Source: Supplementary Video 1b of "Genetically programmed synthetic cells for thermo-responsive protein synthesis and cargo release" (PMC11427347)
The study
The authors build non-living synthetic cells, which are giant lipid vesicles (about 1–50 µm) enclosing a cell-free protein expression mix (PURExpress, based on E. coli machinery) and plasmid DNA. They test whether an RNA thermometer, a short mRNA hairpin covering the ribosome binding site, can control translation inside the vesicles.

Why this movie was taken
To follow vesicles live on a heating stage. The plasmid carries the gene for dGFP, a soluble green fluorescent protein, under a T7 promoter and the thermometer RNAT3-1. Green is dGFP fluorescence, the readout of protein made; there is no membrane marker. For dGFP timelapses, biotin-labelled lipids and neutravidin-coated coverslips were used. Single panel, widefield fluorescence. The stage was switched on at t = 0 and images were taken every 10 min for 2 h (13 frames). Scale bar 50 µm. The video set has a 30 °C and a 42 °C recording; this file is not labelled, but is most likely the 42 °C one.

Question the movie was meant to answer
Does green fluorescence in the vesicles change over the 2 h at this temperature, and if so when, and how does it vary between vesicles?

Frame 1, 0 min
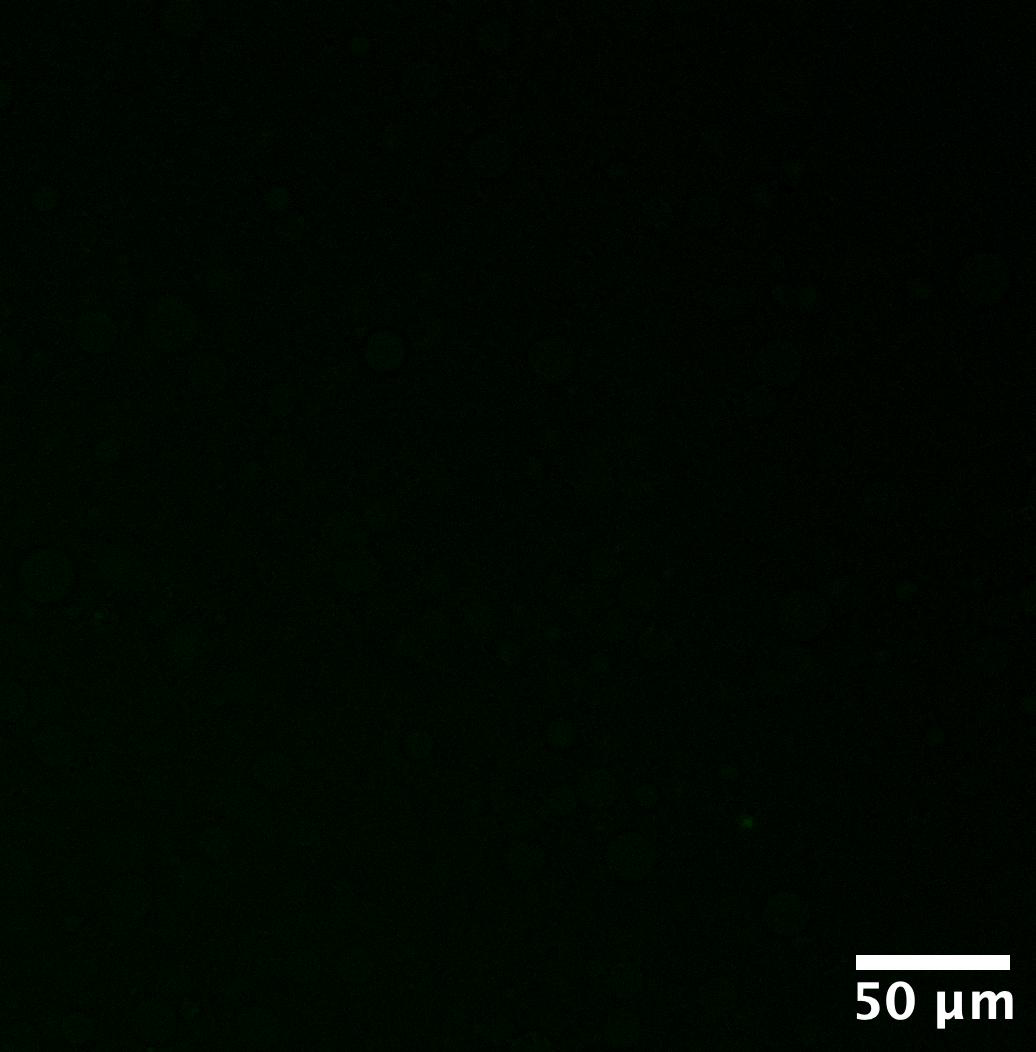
Each synthetic cell is a lipid vesicle holding a minimal gene-expression system: plasmid DNA, T7 RNA polymerase, and E. coli ribosomes, tRNAs, translation factors and an energy supply. The polymerase transcribes the dGFP gene, but the 5′ end of each mRNA should fold into the RNAT3-1 hairpin, which pairs over the ribosome binding site and blocks the 30S subunit. Warming should loosen those base pairs so that ribosomes can initiate. The dGFP made would then fold, mature its chromophore and accumulate, because a soluble protein cannot readily cross the bilayer. The experiment asks whether heat alone releases this block, and how evenly vesicles respond.

As heating begins, the vesicles hold almost no detectable dGFP. They appear only as very faint, evenly filled discs, the larger ones about 12–17 µm across, barely above their surroundings. That trace could be autofluorescence of the expression mix or slight leaky translation before imaging; one frame cannot separate them. The single brighter speck lacks a vesicle's outline and is probably an aggregate. Darkness fits a closed thermometer, but also a system that has not yet had time to make mRNA and mature protein, since dGFP reports only the final step.

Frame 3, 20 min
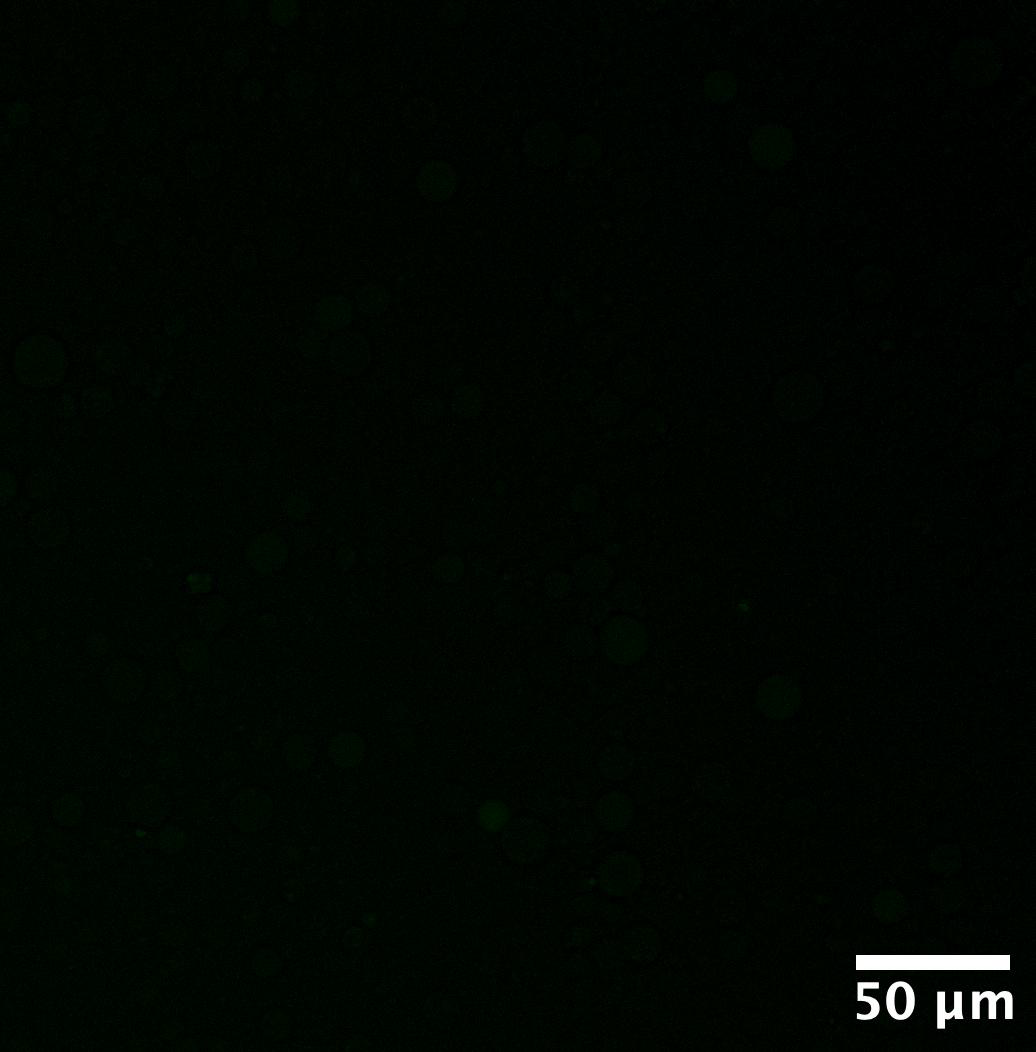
The first few synthetic cells have begun to make dGFP. At 10 min the lumens were still about as dark as at the start; by 20 min a minority have clearly gained signal, as evenly filled discs, as expected for a soluble protein dissolved in the lumen. Most of the other faint discs look the same as at 10 min, so they still show background rather than product. The whole field shifted together by about 70 µm in the first 10 min and then held still, so these vesicles can be matched from 10 to 20 min.

This delay would fit a chain of slow steps: the sample warms, T7 polymerase builds up mRNA, hairpins open, ribosomes translate and the chromophore matures. The frames cannot show which step limits it.

Output already differs between vesicles. One about 10 µm across rises roughly eightfold over its surroundings, while the larger vesicle touching it hardly changes, so sharper focus cannot explain the gain. Because widefield signal grows with depth, its smaller size makes higher dGFP concentration likely. Uneven encapsulation of plasmid, ribosomes or enzymes could explain this, since all share the same heating.

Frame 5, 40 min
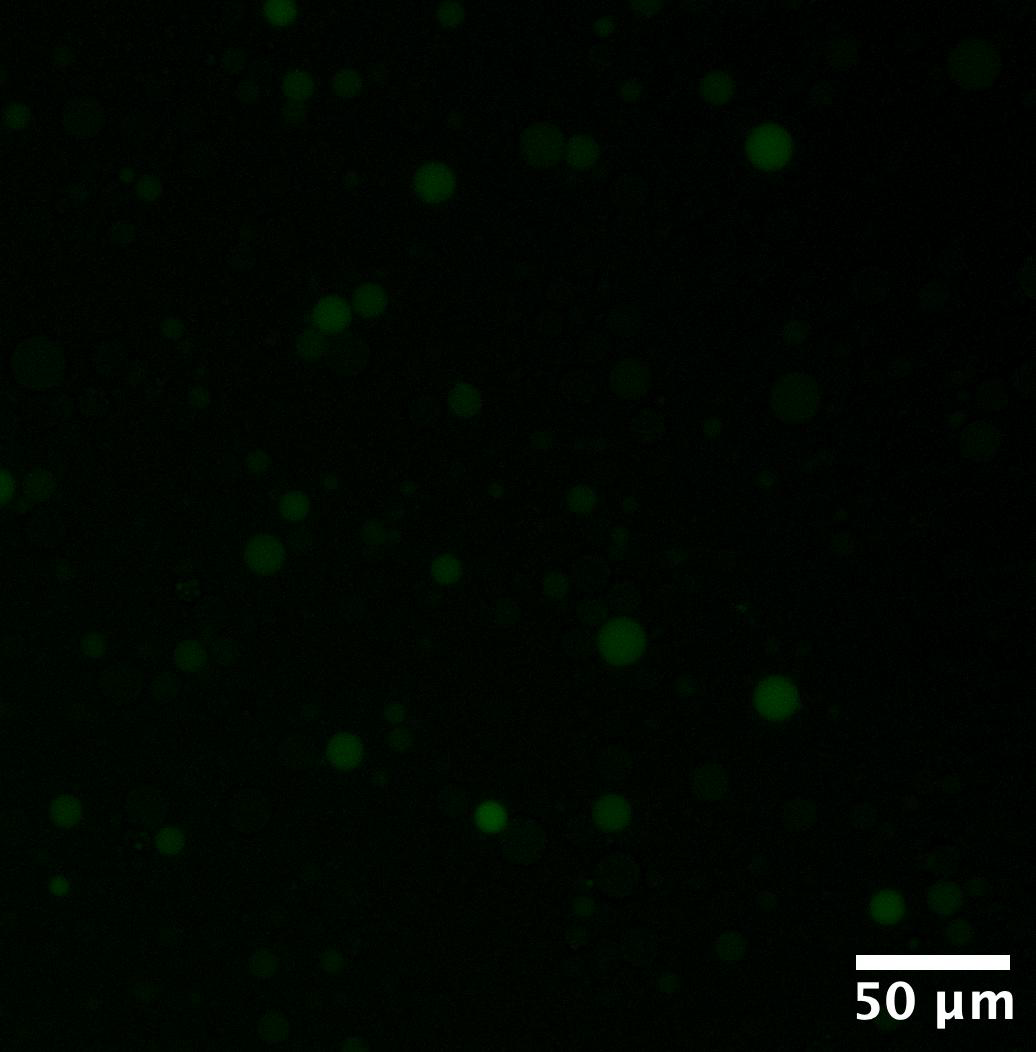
The synthetic cells are now clearly translating: dGFP builds up from 20 to 30 min and again to 40 min, with no plateau yet, as expected if ribosomes are repeatedly reaching the binding site on accumulated mRNA. This fits opened RNAT3-1 hairpins, although without a cooler control this movie cannot separate that from ordinary expression delay. The dGFP fills each lumen evenly while the surroundings stay dark, so it is soluble and largely retained by the membranes.

The early leader, about 10 µm across, still stands out, but several 15 µm vesicles have also become bright. Its larger neighbour and the roughly 18 µm vesicle far to its left remain faint, so focus alone cannot explain the rise. Some faint discs at 20 min therefore probably showed background rather than new dGFP. Size alone does not predict output either; poor loading of machinery or plasmid, or loss of small solutes through a leaky membrane, could explain the weak producers.

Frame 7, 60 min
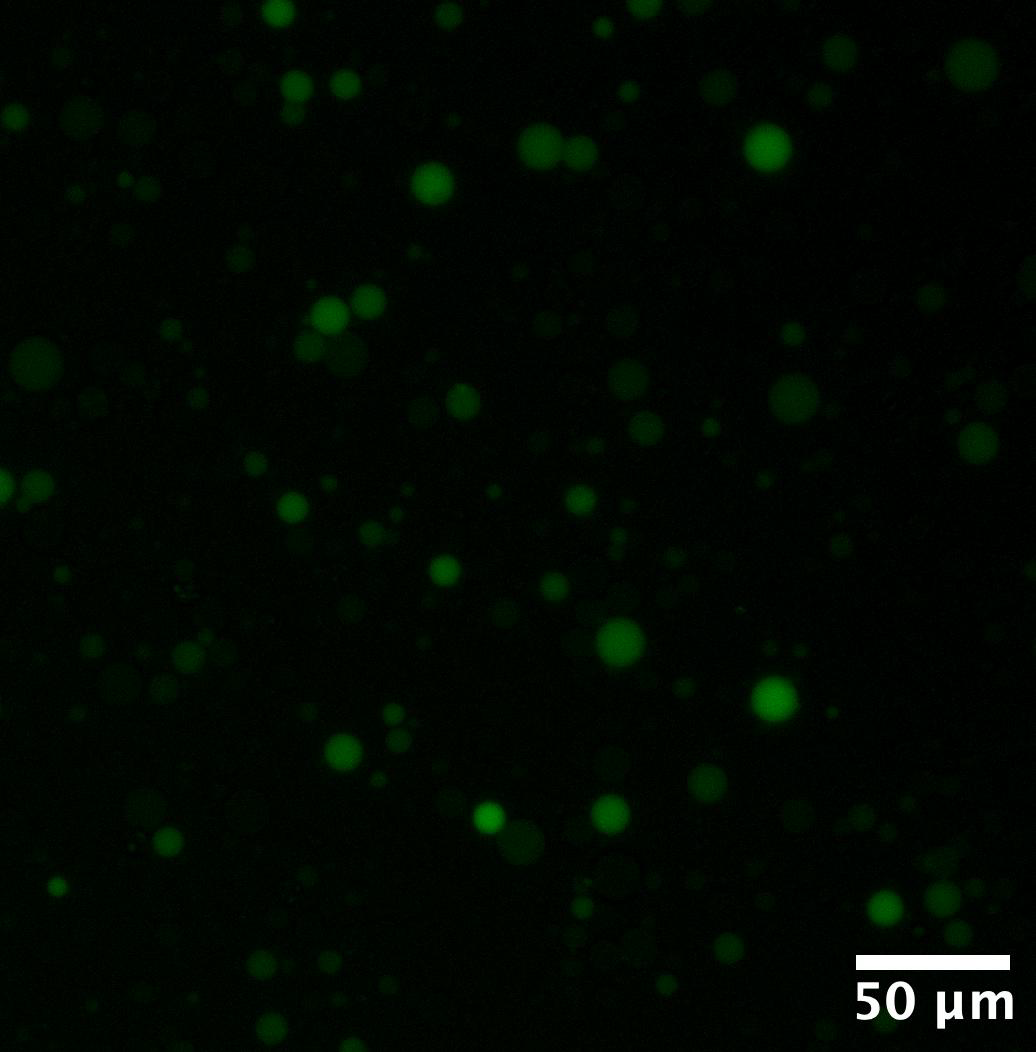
The synthetic cells are still making dGFP, and production has spread to vesicles that lagged. Nearly all lumens brighten at both 50 and 60 min, so translation continues an hour into heating. One 15 µm vesicle touching a smaller one was the dimmer of the pair at 40 min and is now the brighter. The early leader's large neighbour and the 18 µm vesicle, though still faint, roughly triple their signal, so they are slow producers rather than inactive ones. Lower doses of plasmid, polymerase or ribosomes would probably slow their build-up of mRNA and protein.

Some vesicles lose their product. A bright one about 13 µm across is gone by 50 min and a 10 µm one by 60 min, having ruptured or detached. Another of about 11 µm, near the brightest upper vesicle, stays in place and keeps its dGFP but adds almost none after 40 min while its neighbours double. Since all share the same warmth and illumination, this vesicle has probably run out of a private supply or lost its working ribosomes early; a slow leak that balances synthesis is also possible.

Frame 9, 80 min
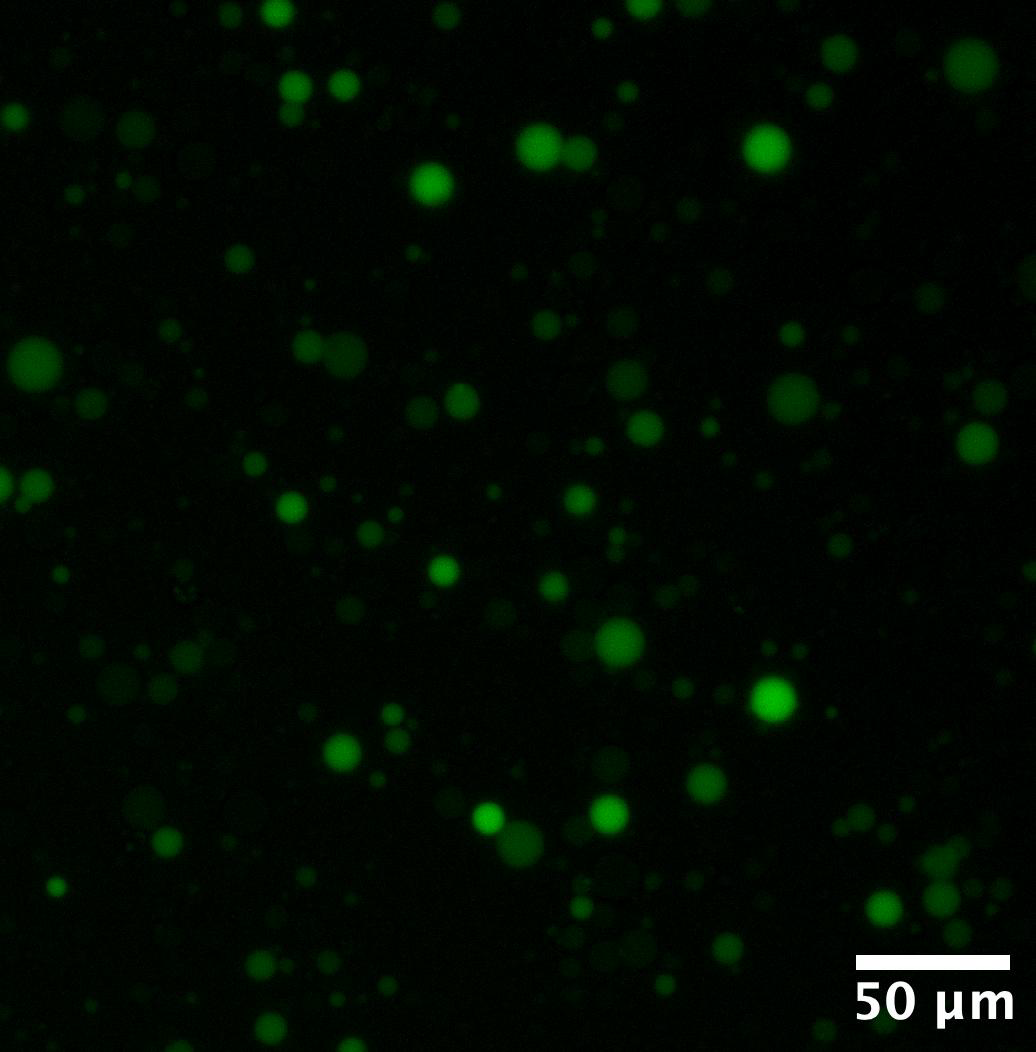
The synthetic cells are still translating at 80 min, and much of the visible gain now comes from slow producers. The 18 µm vesicle and the early leader's large neighbour brighten at both 70 and 80 min, nearly tripling from 60 min, while the leader itself gains about 37%. Several lumens that were almost dark at 60 min now hold clear dGFP. Late starters share the same heating, so their lag probably reflects smaller or less balanced loads of DNA and enzymes rather than a different hairpin state. The leader's gain per 10 min has begun to shrink, so it may be nearing exhaustion of energy or substrates, but it has not reached a plateau.

Losses continue. Two touching bright vesicles vanish together by 70 min, leaving two dimmer neighbours in place. Neither neighbour enlarges, which argues against fusion and favours detachment or rupture, with released dGFP diluted outside. The vesicle near the brightest upper one that had stopped gaining at 40 min is also gone by 70 min, all at once after holding steady, which fits abrupt rupture or detachment better than gradual leakage.

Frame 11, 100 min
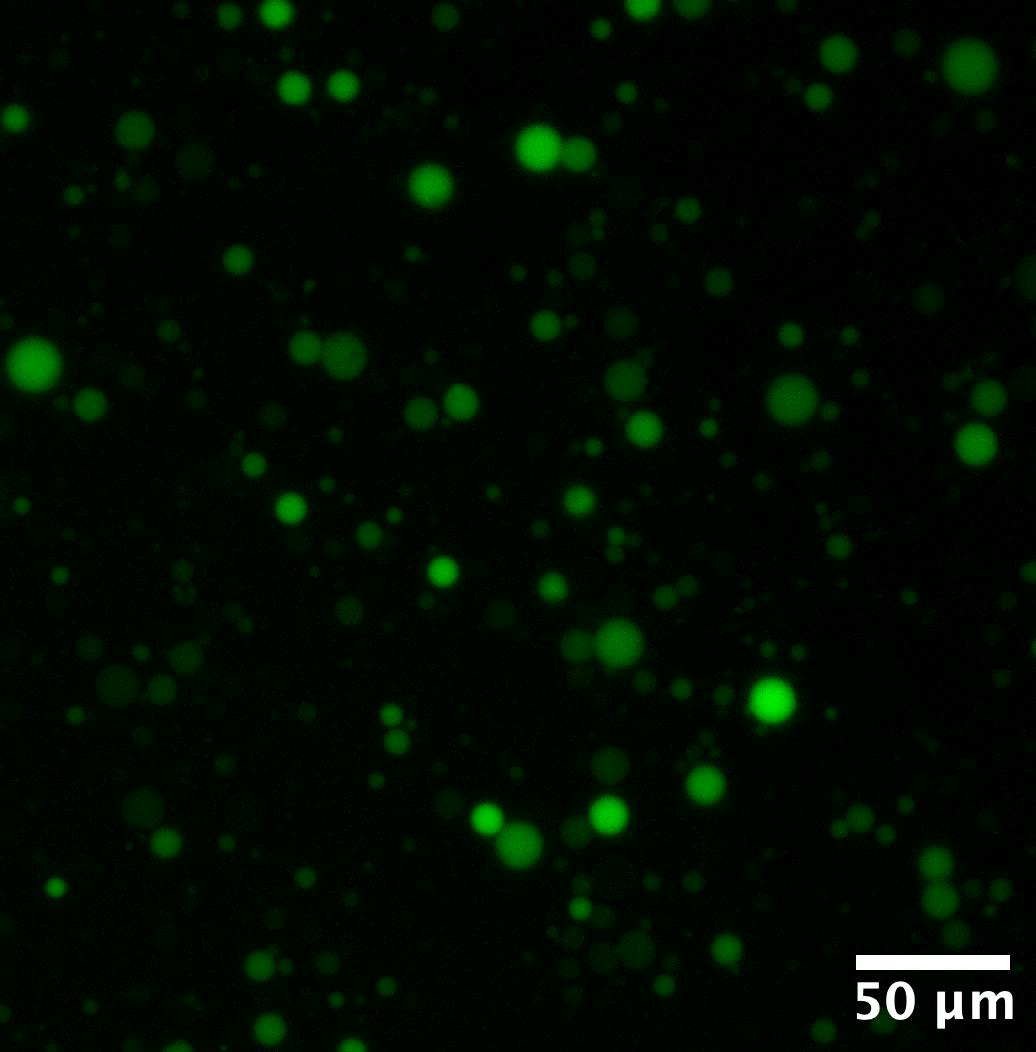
The synthetic cells are now out of step: fast producers are slowing while slow ones keep translating. The early leader gains only about 13% from 80 to 100 min, and most other bright vesicles about 15–60%. Its large neighbour doubles, as does the vesicle of about 18 µm across the field, and a nearly dark lumen touching a bright 16 µm vesicle now holds obvious dGFP. One bright vesicle of about 15 µm, beside the upper touching pair, has stopped altogether: its total signal is level from 90 min. Each vesicle has its own sealed supply, so early producers are probably exhausting energy or substrates, or losing ribosome activity. Bleaching could flatten bright vesicles slightly, but the brightest still gains. Continued synthesis elsewhere shows that the heating itself has not stopped translation.

Losses go on at a steady 2–3% of detectable vesicles per 10 min. At least three bright vesicles are gone by 90 min, and a 12 µm one by 100 min. At one site, a 16 µm vesicle leaves at 90 min a disc of nearly its former width with about a tenth of its signal, and nothing clear at 100. Defocus would spread the light rather than remove it, so a breached membrane losing dGFP fits better, though detachment cannot be excluded. Field-wide brightness therefore underestimates total protein made.

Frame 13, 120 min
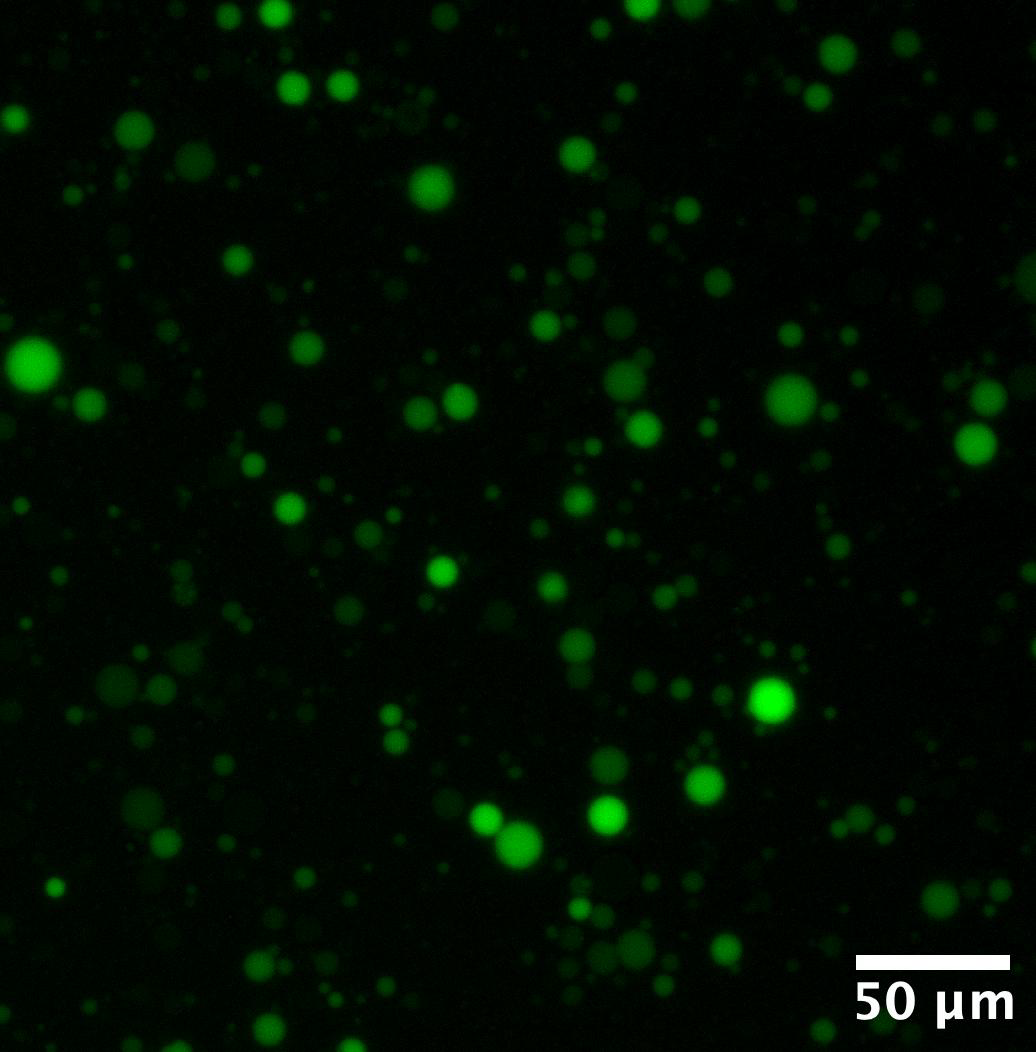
The synthetic cells end the two hours still split: slow producers keep translating while several early ones have become flat. The early leader adds only about 3% after 100 min and a few other bright vesicles add nothing, but its large neighbour brightens at both 110 and 120 min. So do many lumens that were barely detectable at 100 min; about two thirds of detectable vesicles still gain in the last 10 min, so they keep working ribosomes and energy at 120 min. With no shared plateau, depletion probably happens separately inside each membrane, at a pace set by its load.

Vesicle loss continues. A bright 15 µm vesicle and an 18 µm one disappear by 110 min, and two of about 15 µm, plus smaller ones, by 120 min. Touching partners stay in place without enlarging, again favouring rupture or detachment over fusion. One partner brightens even as its larger neighbour vanishes, so its gain is not stray light from that neighbour.

Overall, dGFP rises from near background, in a few vesicles by 20 min and widely by 30–40 min, very unevenly. That fits an open RNAT3-1. The companion recording of the same construct, probably the 30 °C one, becomes much dimmer and clearly brightens only in the second hour, which supports heat control without isolating the hairpin.

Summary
Each synthetic cell is a sealed lipid vesicle in which T7 polymerase copies the dGFP gene and bacterial ribosomes translate the mRNA, provided the RNAT3-1 hairpin leaves the ribosome binding site open. At 0–10 min the lumens held almost no detectable dGFP. A few vesicles gained signal by 20 min while their neighbours did not, and many brightened clearly by 30–40 min. This lag probably combines warming, mRNA build-up, translation and chromophore maturation. Fast producers slowed from about 80 min and several were flat between 100 and 120 min, while slow ones kept gaining dGFP to the end. Because neighbours slowed or stopped at different times under shared heating, each vesicle probably exhausts its own energy, substrates or active ribosomes. The membranes mostly held the protein, since lumens filled evenly and the surroundings stayed dark. Some vesicles were nevertheless lost from 50 min onward, about 2–4% of the detectable ones every 10 min, so the final brightness reflects both synthesis and survival.

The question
Yes: dGFP fluorescence rises strongly, from near background at 0 min to clear signal in many vesicles by 30–40 min, and still increases in most detectable vesicles at 120 min. Vesicles differ in onset, rate, plateau and survival; size alone does not predict output. The 0, 40, 60, 100 and 120 min frames show this clearly. The movie answers the descriptive question well, although focus and vesicle depth limit comparisons of concentration. It answers the thermometer question only partly. The companion recording of the same construct, probably at 30 °C, brightens clearly only in the second hour and its brightest vesicles reach about a third of the displayed signal here. Its grainier image suggests its contrast was stretched, so the real gap may be larger. That supports heat control with some leak at the lower temperature. But neither file is labelled, display scales may differ, and heat also acts on the polymerase and ribosomes, so a hairpin-free control is still needed.

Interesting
Late producers can finish strongest. Of two vesicles about 18 µm across, the fainter at 40 min draws level at 70 min and is clearly the brighter from 80 min to the end. Start time and final yield may depend on different components, such as plasmid or polymerase versus energy supply. I am confident of the crossover, less of its cause. Labelled plasmid plus an mRNA-binding dye could test it.

Large vesicles are lost more often: those of about 10 µm or more disappeared at roughly 6% per 10 min, against about 2% for smaller ones, although one vanishing pair left a larger neighbour in place. Large membranes may rupture under osmotic stress from heating or metabolism, or detach more easily. The losses are clear, but the size bias rests on about twenty events. One large vesicle left a disc of nearly its former width with a tenth of its signal for one frame, which suggests a breached membrane emptying. A membrane dye, z-stacks and varied outer osmolarity could test it.

One vesicle near the brightest upper one stopped gaining dGFP at 40 min, held steady to 60 min while its neighbours doubled, and was gone by 70 min. It may have lost energy or small substrates through a defect too small for dGFP before the membrane failed, or simply been poorly loaded; the early stop is clear, the cause a guess. A co-encapsulated small dye and a dextran, with a membrane dye, would separate these.

